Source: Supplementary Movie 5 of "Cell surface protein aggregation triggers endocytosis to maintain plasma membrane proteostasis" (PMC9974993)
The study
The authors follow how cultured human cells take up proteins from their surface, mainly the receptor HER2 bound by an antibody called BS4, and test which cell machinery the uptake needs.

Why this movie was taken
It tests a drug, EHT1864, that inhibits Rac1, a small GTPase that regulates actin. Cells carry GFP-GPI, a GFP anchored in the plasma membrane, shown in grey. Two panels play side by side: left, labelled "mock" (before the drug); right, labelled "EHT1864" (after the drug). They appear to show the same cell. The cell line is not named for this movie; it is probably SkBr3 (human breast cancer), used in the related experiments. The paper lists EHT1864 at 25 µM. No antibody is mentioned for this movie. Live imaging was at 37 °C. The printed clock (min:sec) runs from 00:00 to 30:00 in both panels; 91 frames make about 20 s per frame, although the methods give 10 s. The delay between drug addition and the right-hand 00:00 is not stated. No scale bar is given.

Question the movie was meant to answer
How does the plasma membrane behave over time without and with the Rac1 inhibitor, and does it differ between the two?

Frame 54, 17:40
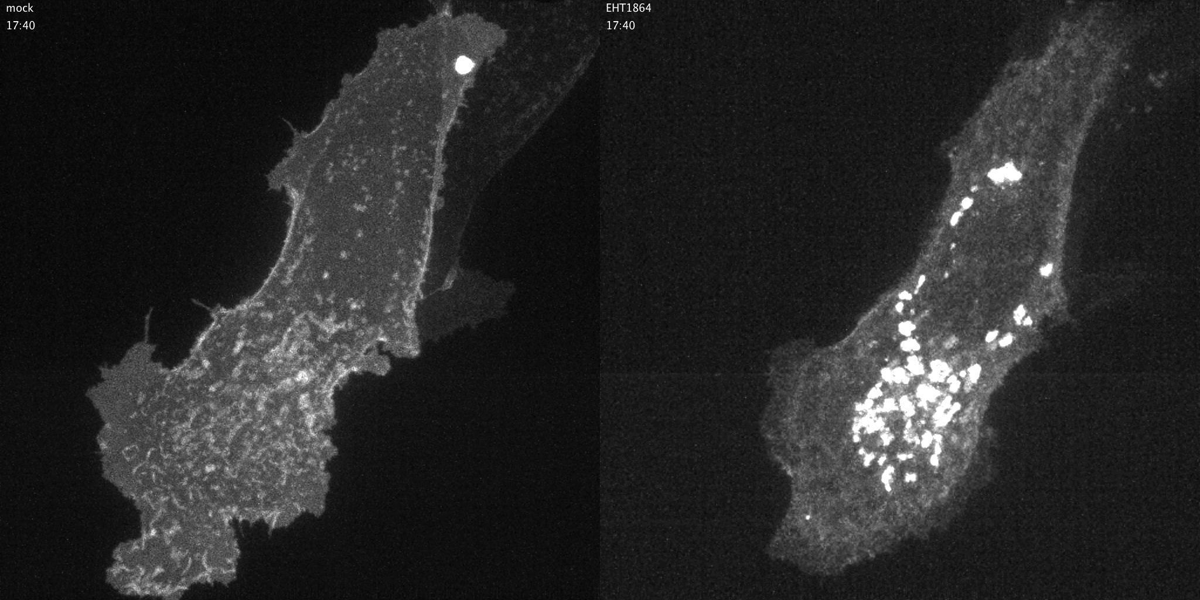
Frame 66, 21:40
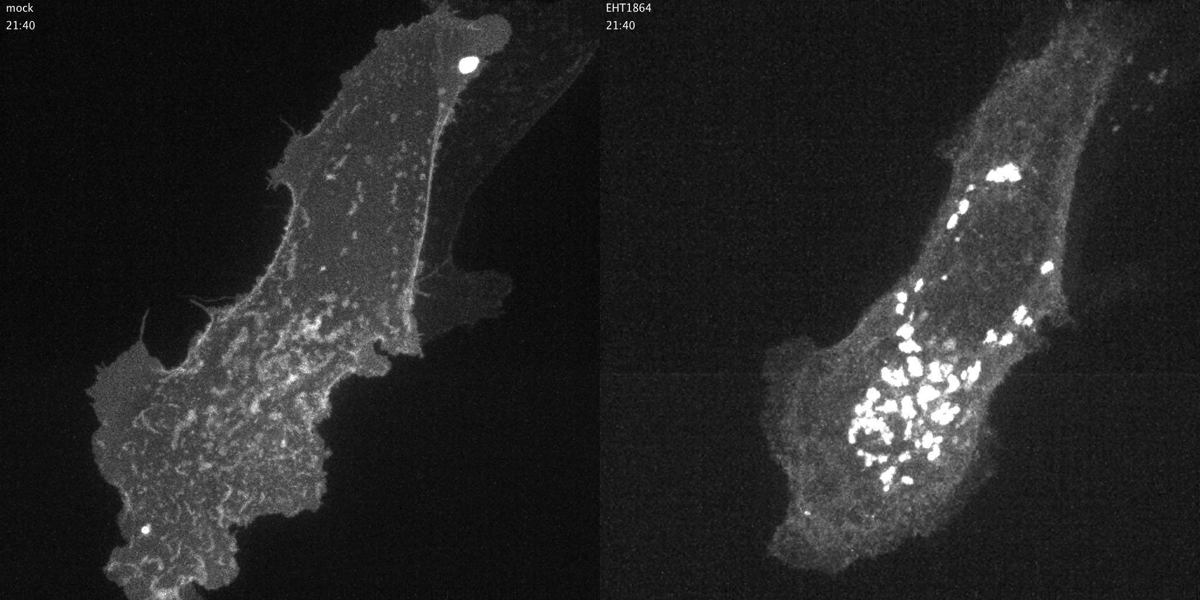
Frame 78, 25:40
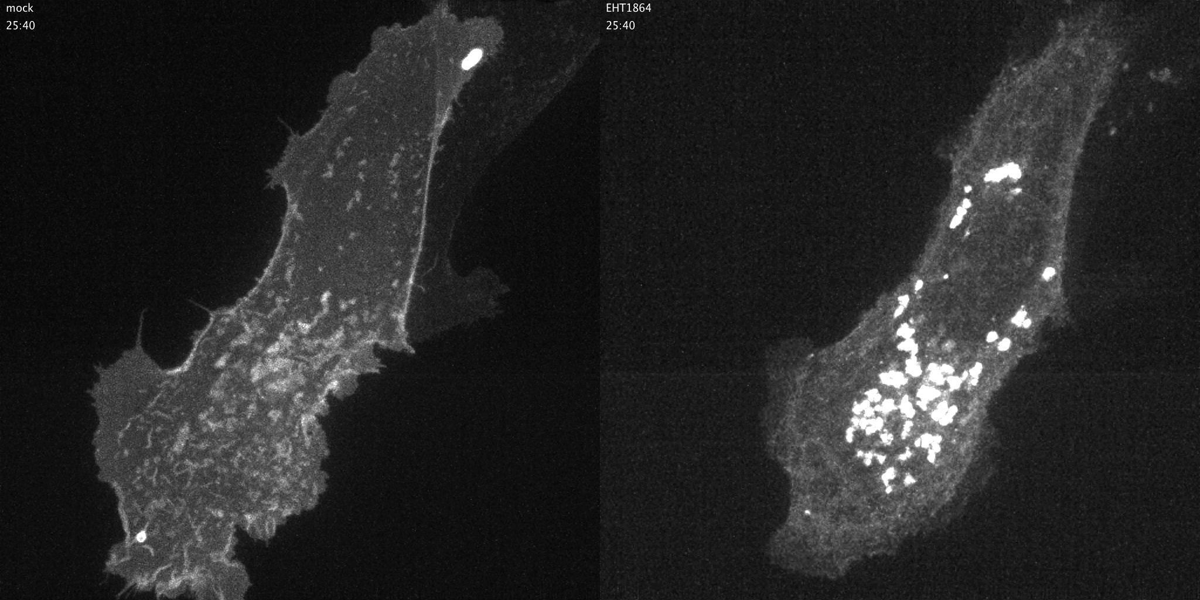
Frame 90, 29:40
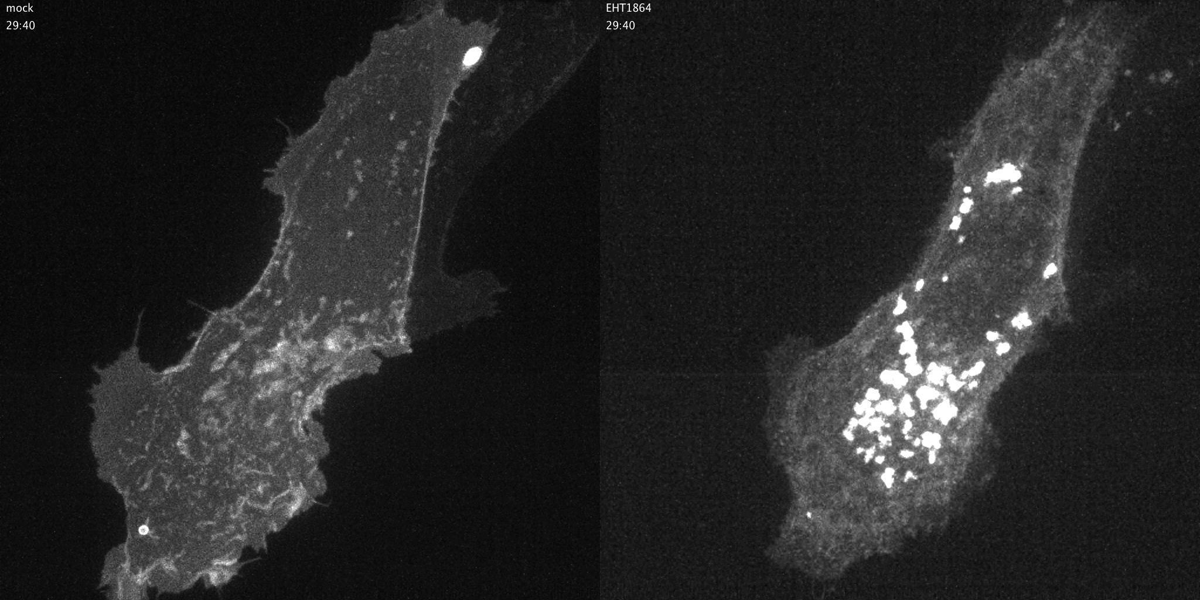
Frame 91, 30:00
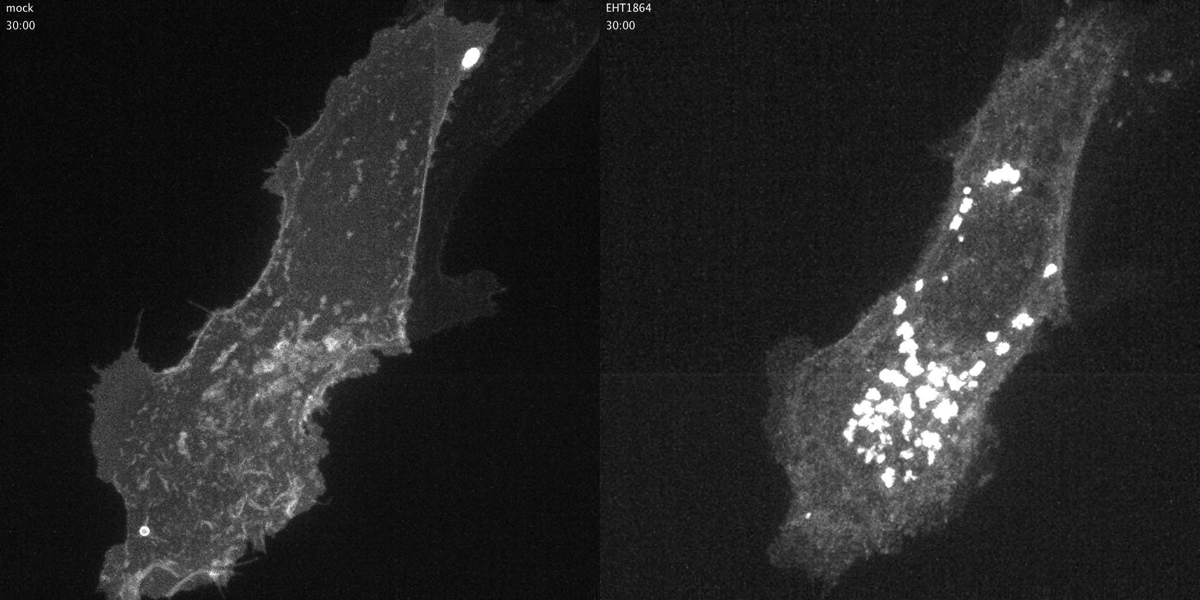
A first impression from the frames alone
A fold condenses into a bright spot that later opens into a stable, dark-centred ring with strands. Frames: a faint spot and strand (about 17:40-18:00) become a blob or loop (19:40), then a very bright compact spot (20:20). A dark centre appears from about 23:00-24:00. The structure stretches along a stalk (24:40-26:20), then is a clear ring to 30:00. The order is unusual: macropinosomes usually start as large fluid-filled spaces and shrink, whereas here the compact state precedes the visible lumen. Inference: a small sealed compartment may be swelling, a collapsed cup may be reopening, or focus may have moved to its equator. It outlasts almost every other fold in this cell, so it differs in kind from ordinary ruffles.

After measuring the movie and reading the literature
A membrane loop tightens, then widens into a ring
In one untreated cell, a small surface fold becomes a loop, collapses to a bright spot, and over about ten minutes widens into a lasting vesicle-like ring about 0.8 micrometres across with a short strand; this single event is most likely an ordinary newly formed macropinosome, though nothing here tests whether it is sealed.

What cannot be tested comes first. No fluid marker, surface quencher, raw z-stack or endosome marker exists for this movie, so whether the structure is sealed, internal or fluid-filled is unknown. It is one event in one cell, and it did not recur in three testable movies. Two further movies, 4 and 7, are moving 3D renderings and could not be used.

Macropinosomes are vesicles that form when membrane ruffles fold over and trap fluid. The first reader saw a fold shrink to a bright spot and then open as a ring, and found that order unusual.

The object is real and can be followed in all 39 frames from 53 to 91. It arises in place from a curved ruffle that beads at the neck of the tip lobe. It ends as a dark-centred ring about 7 pixels, or 0.8 µm, from rim to rim.

The order needs correcting. Before the bright spot, in frames 59-60, it is a dim loop whose centre is already darker than its rim. It then collapses, and in frames 62-69 the pixels are clipped, so a lumen could be hidden. The visible sequence is loop, compact spot, ring.

The later widening is secure. Outer radius at a fixed level is 4.45-4.96 pixels in frames 62-69 and 5.52-5.79 in frames 84-91, and shell fits agree at every blur tried. From the unclipped loop to the ring, projected GFP roughly doubles while the cell bleaches. From the compact spot to the ring, a gain is likely but not shown: clipping hides early signal, and with the sharpest assumed blur the spot could already hold as much GFP as the ring. A ring detector follows this object for the last 13 frames, while 14 other tracks last one or two frames, though dim rings may be missed.

The best explanation, inferred, is a new macropinosome that was squeezed and then rounded. The nearest paper opened describes new macropinosomes in RPE1 cells that are irregular and squeezed, then become round, while many collapse. Ruffle collision, sealing and collapse are also described in macrophages. The main rival is an unsealed head on a membrane strand, which the movie cannot exclude.

The source paper uses the movie to show that Rac1 inhibition stops lamellipodial movement. Supplementary Fig. 3d contains an unlabelled dot at the matching place and time. What is left as new is one unmarked example with a very bright compact stage; this is a new case of a known kind, of modest interest.

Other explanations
1) Unsealed surface structure: a head, bleb or curled tube on a strand (about 24%). For: a strand is attached for much of the sequence; nothing shows sealing. Against: round and stable after the strand shortens. Not excluded.
2) Debris or an extracellular vesicle wrapped by membrane (about 8%). For: bright compact; another bright body lies at the other end of the cell. Against: emerges in place from a ruffle.
3) Focus change of an unchanging object (about 4%). Against: surrounding membrane dims smoothly, shape changes through loop, spot and pear. The Methods describe z-stacks, but whether this movie is a projection is not stated.
4) Display clipping (about 4% as a full explanation). It can create an apparently solid spot and cannot be separated from part of the apparent GFP gain. It does not explain the wider outer radius: widening holds in every fit.

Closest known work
Nearest: PMC8590015 (opened, selected passages). In RPE1 cells new macropinosomes are irregular and squeezed, leave an actin coat through gaps and become round; about 40% gain endosomal identity, others collapse. Same: irregular, squeezed, then round and persistent. Differs: PI3P and actin markers, tracked vesicles over 1 µm, different cells. Left as new: only one unmarked GFP-GPI example, smaller, with a very bright compact stage between loop and ring.
PMC8355319 (opened, selected passages): ruffle collision and sealing, collapse of spherical shapes without PI3K, later tubulation and fusion, and the twisting tentpole model. Differs: macrophages, lattice light sheet.
PMC8236918 (opened): CYRI-A on nascent macropinosomes; no size sequence in the passages read.
PMC9203271 (abstract only): macropinosome shrinkage, the usual trend.
PMC8203412 (abstract only): cups that become tubules.

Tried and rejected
- "Membrane is added after the compact stage" as a firm claim (made in my first version): withdrawn to likely, because a 1.0 px blur fit allows the clipped spot to hold as much or more GFP than the ring.
- "Brighter than any other fold": other folds reach smoothed peaks of 201-234 against 239-250 (clipped) for the ring, so not distinctive.
- Ring carried into the drug panel: a compact spot at a plausible position, never a ring; background-subtracted flux falls from about 5,900 to 4,200; identity unproven.
- Movie 3 long-lived growing object: the scale bar and label.
- First ring fits were unstable under clipping; shell fits replaced them, residual 3.5-10 grey levels depending on blur. An earlier shell fit gave late R 4.0 px with lower rim amplitude than the compact spot (230 against 310), which also argued against reading brightness as density.

